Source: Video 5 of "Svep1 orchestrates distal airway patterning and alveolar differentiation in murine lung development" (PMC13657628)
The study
The authors compare lungs of normal and Svep1 knockout mouse embryos, and culture dissected embryonic lungs with or without added proteins or inhibitors, to test what Svep1 does in airway branching and later lung maturation.

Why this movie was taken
It is the treated member of a pair; Video 4 is the control. It shows a lung explant from a normal (Svep1+/+; the caption prints "+/++") embryo at embryonic day 12.5, cultured on a transwell insert with recombinant SVEP1 protein (a fragment, 10 µg/ml in the methods). Single panel, greyscale; no fluorescent marker is mentioned and it looks like transmitted light. Per the methods, images were taken every 10 min over 48 h. The file has 564 frames. No clock, scale bar or labels are visible in the first and last frames, so the treatment is known only from the file name and caption.

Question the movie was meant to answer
How do the airways of a normal embryonic lung grow and branch over two days when SVEP1 protein is added?

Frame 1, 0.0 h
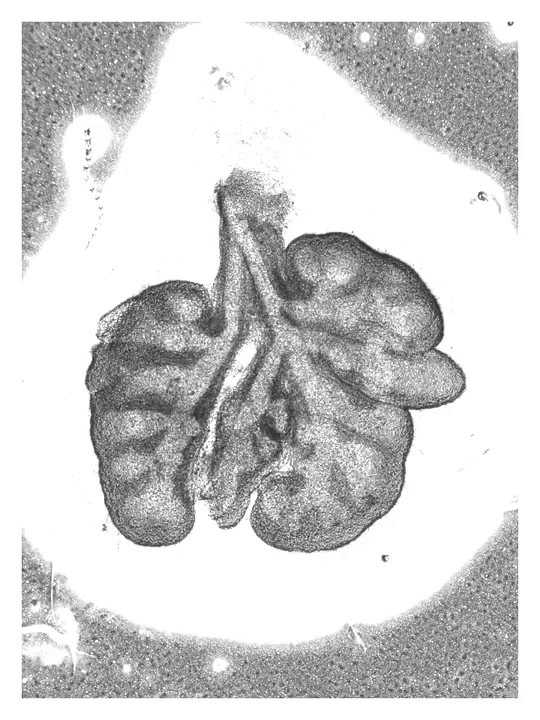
This is an embryonic mouse lung early in branching morphogenesis: epithelial tubes growing into mesenchyme, wrapped in a thin mesothelium. From other work, distal mesenchyme supplies FGF10, which drives proliferation and outgrowth of epithelial buds. The buds answer with SHH and other signals that restrict FGF10, while matrix and differentiating smooth muscle help decide where tips split and where stalks stay narrow. SVEP1 is a large secreted matrix protein that can bind integrin α9β1, so added fragment could plausibly alter how tips grow, divide or widen. The experiment asks which, and only comparison with the untreated control can assign an effect to the protein.

The explant begins with its basic plan already laid down. The airway divides into two main bronchi, seen as pale tubes edged by darker, denser tissue. The left lung is a single lobe with a row of lateral branches; the opposite side is divided into cranial, middle and caudal lobes, with the slender accessory lobe near the midline. Buds end as broad, pale, rounded tips close to the lobe margins, with darker mesenchyme filling the clefts between them. Tips are still few and large, leaving much branching ahead. Without a marker, epithelium and lumen cannot be cleanly separated, and growth cannot be judged from one frame.

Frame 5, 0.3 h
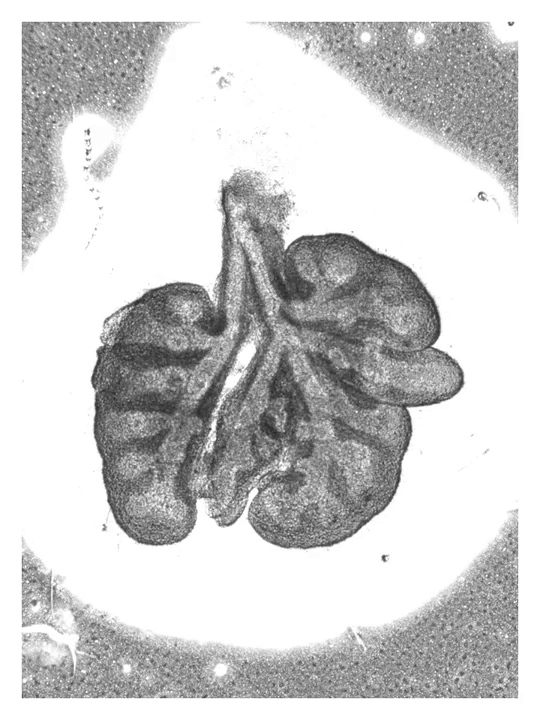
The explant draws in slightly over these first 20 minutes rather than growing. The left lobe's outer margin moves toward the midline in both steps, the gap beside the accessory lobe narrows, and the lower end of the right caudal lobe retracts a little, while the bronchial layout and number of tips stay the same. Proliferation and FGF10-driven bud outgrowth normally take hours, so this is probably mechanical settling: freshly dissected tissue relaxing onto the membrane, with some actomyosin tension in mesenchyme and mesothelium possibly helping to compact it. Fluid or temperature equilibration could do the same.

The mesenchyme between branches looks denser and the airway walls stand out better, with small ring-like outlines appearing in several lobes. The rings may be buds seen end-on, but a focus shift could reveal them just as well, so I would not count them as new branches. Nothing here can yet be credited to SVEP1.

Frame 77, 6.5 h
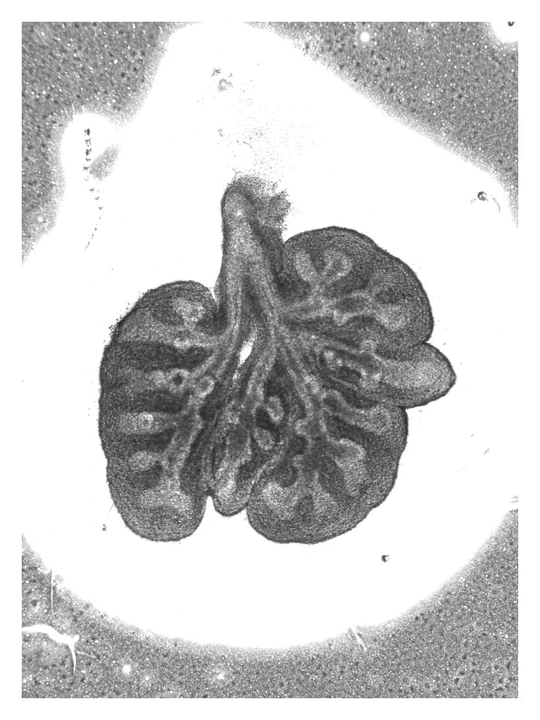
The lung finishes compacting early and then reorganises inside a steady outline: its projected area falls by roughly another 4% up to about 2.7 h and then holds, while its airways resolve into narrow, sharply edged tubes. Between about 3 and 6.5 h, the cranial lobe's airway becomes a clear stalk with several rounded tips, the middle lobe's airway shows a low bud on each flank, and scalloped buds stand out in the caudal lobe. The left lobe's lowest airway already ends in a broad, two-cornered tip. Epithelial bud shaping and tighter mesenchymal packing probably both contribute, but tissue flattening also improves contrast, so some of these tips may have been present already.

The rings in the left lobe stay in place and sharpen over hours, making a passing focus shift less likely than real buds or tubes seen end-on; whether any are new remains open.

The gap between the left and accessory lobes mostly closes, and the ragged left margin smooths, consistent with continued settling and mesothelial tension. The tracheal stump also rounds off, perhaps as its cut end contracts or heals. None of this isolates a SVEP1 effect.

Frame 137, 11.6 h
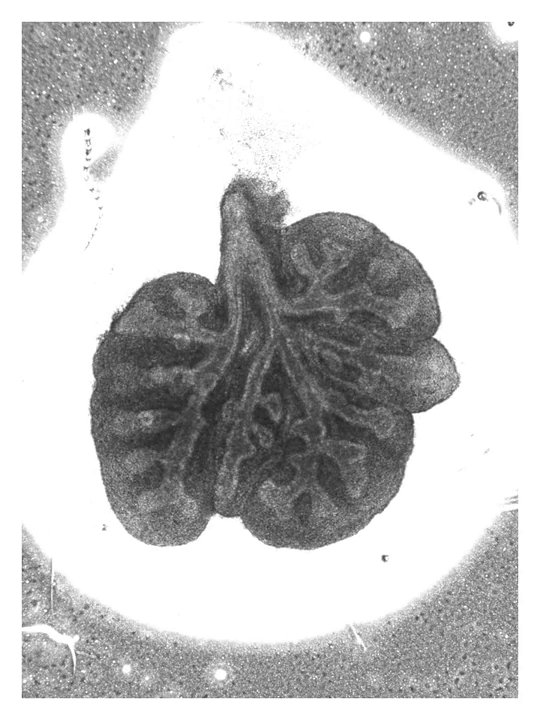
The lung has switched from compacting to spreading: every lobe margin moves steadily outward from 6.5 h, adding roughly a tenth to the projected area. The cranial lobe's upper edge and the left lobe's outer edge advance most. Cell proliferation and fluid-filled airway expansion probably contribute, but the dark lobe rims also thin and the slit between the bronchi closes, so the tissue is probably flattening on the membrane as well.

The airways show remodelling beyond simple spreading. Paired pale walls now bound a greyer interior, probably the lumen, along bronchi and stalks. In the right caudal lobe, a rounded tip broadens into an angular, flat-ended one. In other lungs, such flattening often precedes tip splitting, but no completed split is clear here.

Two rings beside the left bronchus fade into the tubes while a more lateral one persists, so these two were probably tubes or buds seen end-on that tilted as the tissue flattened, not new branches.

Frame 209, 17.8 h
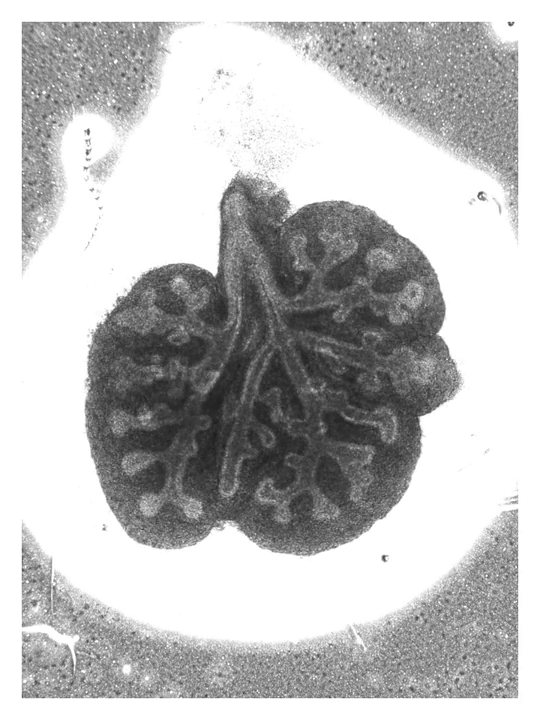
The lung is now branching in earnest: its epithelium rounds up side buds and reshapes tips while the lobes enlarge by only about 7%. In the middle lobe, the bud facing the cranial lobe, until now a low bump on the stalk, stands out as a rounded bud by about 13.7 h and then gains a neck, and its partner on the opposite flank swells. A bump on the cranial stalk becomes a knobbed branch. A rounded lateral tip in the right caudal lobe flattens into a mushroom shape, and the lobe's flat-ended tip becomes scalloped, supporting early splitting. The left lobe's lowest airway, already broad and two-cornered, separates into two rounded tips by about 14 h, although better contrast may exaggerate the change.

Local proliferation, cell-shape change and FGF10-driven outgrowth are probably at work, with matrix or smooth muscle perhaps holding stalks narrow between swelling tips. A broad dark mesenchymal rim lies beyond the tips, so peripheral mesenchyme seems to be spreading or growing along with the epithelium. The lower cleft beside the left lobe shallows. The untreated explant of the paired movie is also branching at this time and began slightly more branched, so no effect of SVEP1 can be read yet.

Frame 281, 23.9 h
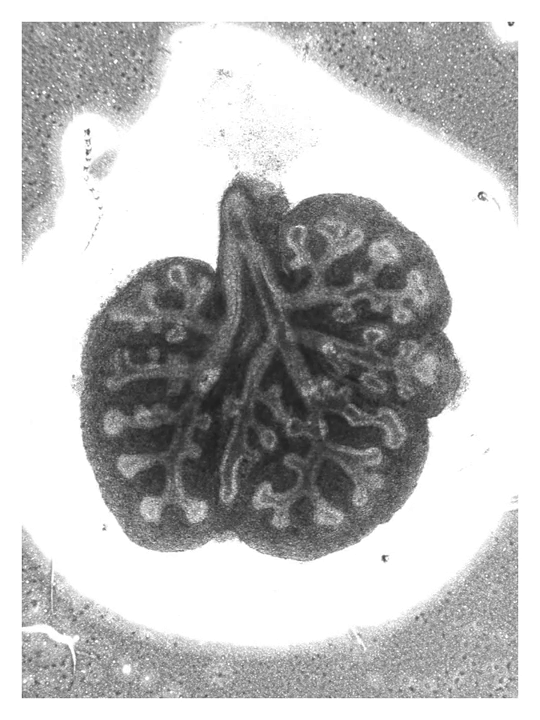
The epithelium now builds mainly by pinching side buds into necked tips, while the lobes enlarge by only about 6%. In the middle lobe, both flank buds swell, the one facing the cranial lobe gaining a narrow neck by about 20.8 h, and the pale distal mass resolves into several knobs. Bumps along the cranial stalk round up similarly, and the left lobe's upper branches gain rows of short side buds, resembling the domain branching described in other lungs. In the right caudal lobe, the scalloped end separates into an upper finger and lower knobs, strengthening the case for splitting, whereas the left lobe's lowest fork keeps two swollen tips. Buds tilting into view may exaggerate the gain.

The proximal airways also begin to change calibre. They were steady until about 20 h; from then single 10-minute steps can open or close a lumen. The left bronchus keeps an open lumen from about 20.3 to 23.8 h, while the lower right bronchus stays closed from about 21 h almost to the end of the interval. In other lungs, tonic and peristaltic contractions begin as soon as airway smooth muscle forms (PMC4493131), so this probably marks the muscle becoming functional, although fluid movement alone could contribute.

The untreated control already has an interior crowded with ring-like buds at this time, while this lung keeps long stalks with broad mesenchyme between them. The control began slightly ahead, so this difference is suggestive only.

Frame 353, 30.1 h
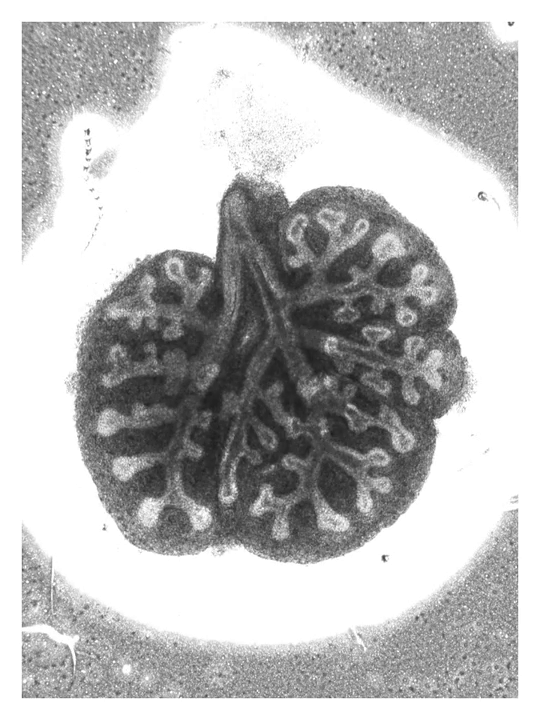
The epithelium keeps multiplying its tips, now mainly by separating clustered ends into individual necked buds. The middle lobe's pale distal mass resolves into a rosette of separate tips, and the right caudal lobe's lower knobs lengthen into two fingers by about 27–28 h, so its once flat end now carries three tips. The side buds already lined up along the left lobe's upper branches become rounder and more distinct rather than clearly more numerous.

Not every broadened tip splits evenly: the mushroom-shaped one extends mainly from its lower corner, leaving the upper as a bump. Perhaps local FGF10 or neighbouring tissue favours one side. The caudal lobe's lowest tip has become wedge-shaped, possibly preparing to divide.

Lobe margins creep outward, with about 5% more projected area, but the tips advance slightly faster, so the mesenchymal rim beyond them begins to thin. Epithelial outgrowth is starting to outpace peripheral mesenchyme, through faster tip extension, thinner mesenchyme or both.

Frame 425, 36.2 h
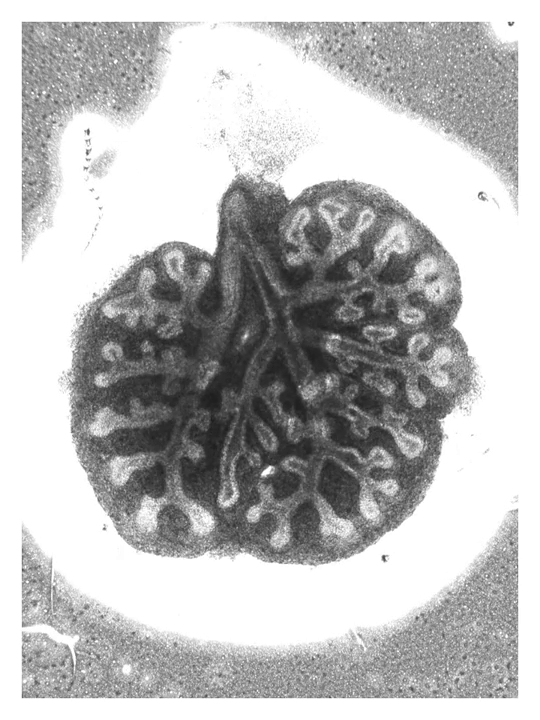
The epithelium has entered another round of tip division: swollen ends widen and flatten before they split. The clearest case is in the cranial lobe, where a large rounded tip is indented from about 33 h and becomes a chevron with two arms. The right caudal lobe's wedge-shaped tip broadens into a two-cornered end with a shallow notch, which supports the earlier suggestion that it was preparing to divide. In the left lobe, several lateral tips and the lower fork's ends also flare, but none has clearly separated. Uneven proliferation, with stiffer matrix or smooth muscle at the cleft, could produce this shape; neither is visible here.

Not all tips are in step. The middle lobe's rosette changes little, while the caudal fingers mainly round up on their necks. Lobe margins still creep outward, but the tips gain on them and the mesenchymal rim thins further. The right bronchus and its first branches now change calibre between successive frames, which suggests contractions reaching beyond the main stem. A bright sliver opens between the accessory and caudal airways, perhaps a gap in the tissue rather than an airway. The untreated control is more densely branched in its interior by this time, but it also began slightly ahead.

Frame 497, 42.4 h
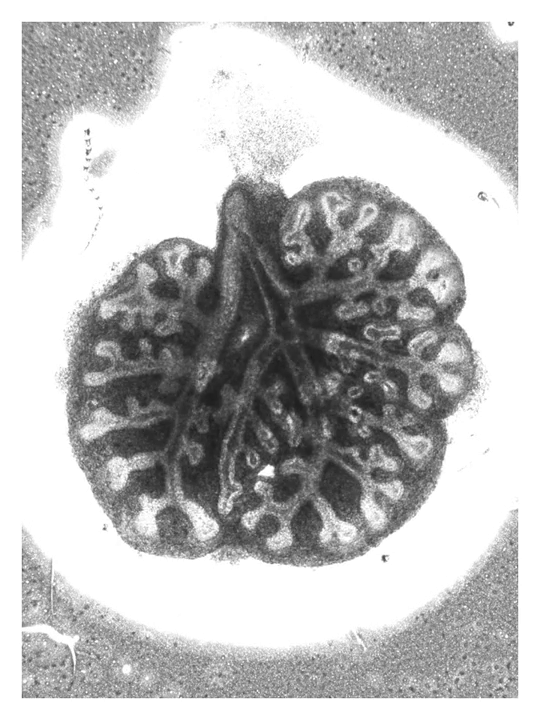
The epithelium is completing some of the splits it had prepared. In the right caudal lobe, the two-cornered tip deepens its notch and by about 38 h ends in two unequal rounded lobes on a shared stalk, confirming that it was dividing. In the left lobe, the outer end of the lower fork sprouts a knob from its side from about 39 h, and by 42 h the knob stands apart from the main tip. The tip just above keeps enlarging and bending into an angular, elongated shape without dividing, so broadening does not lead quickly to a split in every tip. The cranial chevron looks less distinct as its arms swell together, while short side bumps appear along its stalk. The accessory airway narrows, and its end kinks with a small side knob.

Small rings sharpen between the middle and caudal lobes from about 39 h, and a bud on the cranial stalk turns into another. They are probably thin tubes or buds seen end-on, either newly sprouted or turned into view. The sliver beside the accessory lobe widens and stays as bright as the cell-free surroundings, supporting a tissue gap, perhaps pulled open by spreading lobes.

Lobe margins advance only slightly, about 3% in area, and the mesenchymal rim over the tips keeps thinning.

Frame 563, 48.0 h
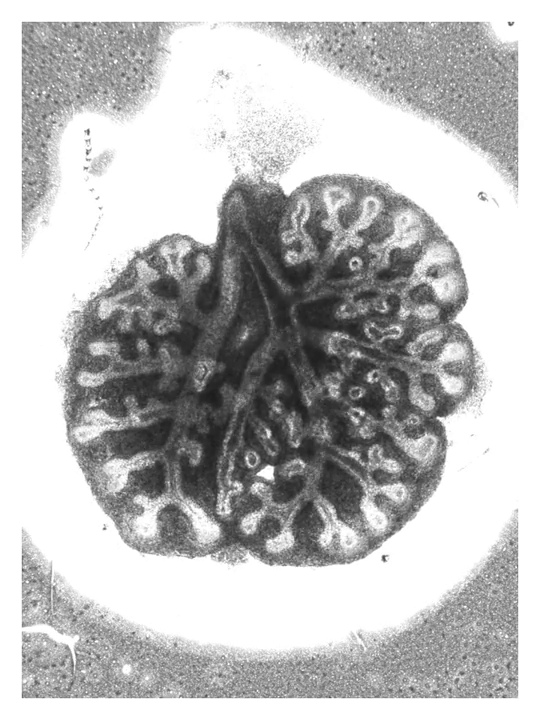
The epithelium is still branching at the end of culture, finishing some splits while preparing others. In the right caudal lobe, the notch in the recently divided tip deepens, leaving two short fingers. In the left lobe, an upper side bud extends toward the margin almost parallel to its parent tip, and the knob on the outer end of the lower fork gains a neck. The tip above that fork goes on broadening without dividing. The cranial chevron ends as a swollen tip with only a faint cleft, so its split remains unfinished. The rings persist, supporting real tubes or buds seen end-on.

The main bronchi, and now the lobar airways too, widen and narrow between successive frames without clear net change in these hours. That fits smooth-muscle contractions sampled too sparsely to follow.

Lobe margins advance only marginally, while the mesenchymal rim over the tips has thinned to about half its depth at 24 h. The explant ends roughly a third larger in outline than it began. The untreated control enlarges by a similar fraction, yet at 48 h its interior is packed with small ring-like buds, where this lung still shows long stalks separated by broad dark mesenchyme. The control started somewhat larger and more branched, so added SVEP1 may restrain interior branching, but one pair of lungs cannot establish it.

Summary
The embryonic lung builds its airway tree by pushing epithelial tubes into mesenchyme. From other work, mesenchymal FGF10 drives bud outgrowth, epithelial SHH feeds back on it, and matrix and smooth muscle help shape stalks and clefts; none of these is labelled here.

The explant starts with its lobes and main branches already in place. It compacts by about 7% until about 2.7 h, then holds its outline to 6.5 h while its airways resolve into narrow tubes, probably through both tissue settling and epithelial shaping. It then spreads by roughly a tenth in area by 11.6 h, through growth, flattening or both. From about 13 to 30 h, side buds round up on necks and clustered ends separate into tips, notably in the middle and right caudal lobes. From about 20 h the bronchi begin abrupt changes of calibre. From about 33 h, cranial and caudal tips widen and indent; a caudal split is clear by about 38 h and deepens by 48 h, and a left-lobe fork gains a side knob. The explant ends about a third larger than it began, and the mesenchymal rim over its tips thins to about half its 24 h depth.

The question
Partly answered. With SVEP1 reportedly added, the normal lung keeps branching for two days, by side budding and by tip splitting, so the protein does not block branching completely. Its paired untreated control enlarges similarly, by just over a third, and has a similar number of tips along its margin at 48 h (about 26 against 24). The difference is inside: the control fills with small ring-like buds, ending with roughly 1.5–1.9 times as many separate epithelial profiles, while the treated lung keeps long stalks and broad mesenchyme between them. This is consistent with added SVEP1 restraining branching, mainly in the interior. It is not proof: the control began about 14% larger and somewhat more branched, there is one explant of each, and overlap and focus make profile counts only a proxy for branches. A difference in starting stage could explain part of the gap.

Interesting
1. The proximal airways are steady until about 20 h, then open and close within single 10-minute steps; by 40–48 h this reaches the lobar branches. Tonic and peristaltic contractions are known to begin as airway smooth muscle forms (PMC4493131), so this may show the muscle becoming functional. The calibre changes are clear, the cause less so. The control begins earlier, by 12–19 h, which could mean it is developmentally ahead or that SVEP1 delays the muscle. Imaging every few seconds in stage-matched lungs, with a contraction blocker, would separate these.

2. A grainy fringe grows from fixed patches beside the left and middle lobes from about 18–21 h. Mesenchymal or mesothelial cells may be leaving the explant, though shed debris is possible; confidence is low to moderate. The control's margin stays mostly smooth, with a small patch below the caudal lobe. Lineage labels, higher-magnification tracking and more lungs would tell.

3. Tissue around the main bronchi darkens mostly in the first 18 h, while distal tips brighten from about 18 h onward, so the contrast between core and tips keeps growing. The control reaches the same central darkness, so this is probably general to culture rather than a SVEP1 effect. Proximal mesenchyme may be condensing or differentiating, and distal lumens widening or thinning; sections stained for smooth muscle actin, proliferation and cleaved caspase-3 could separate these.

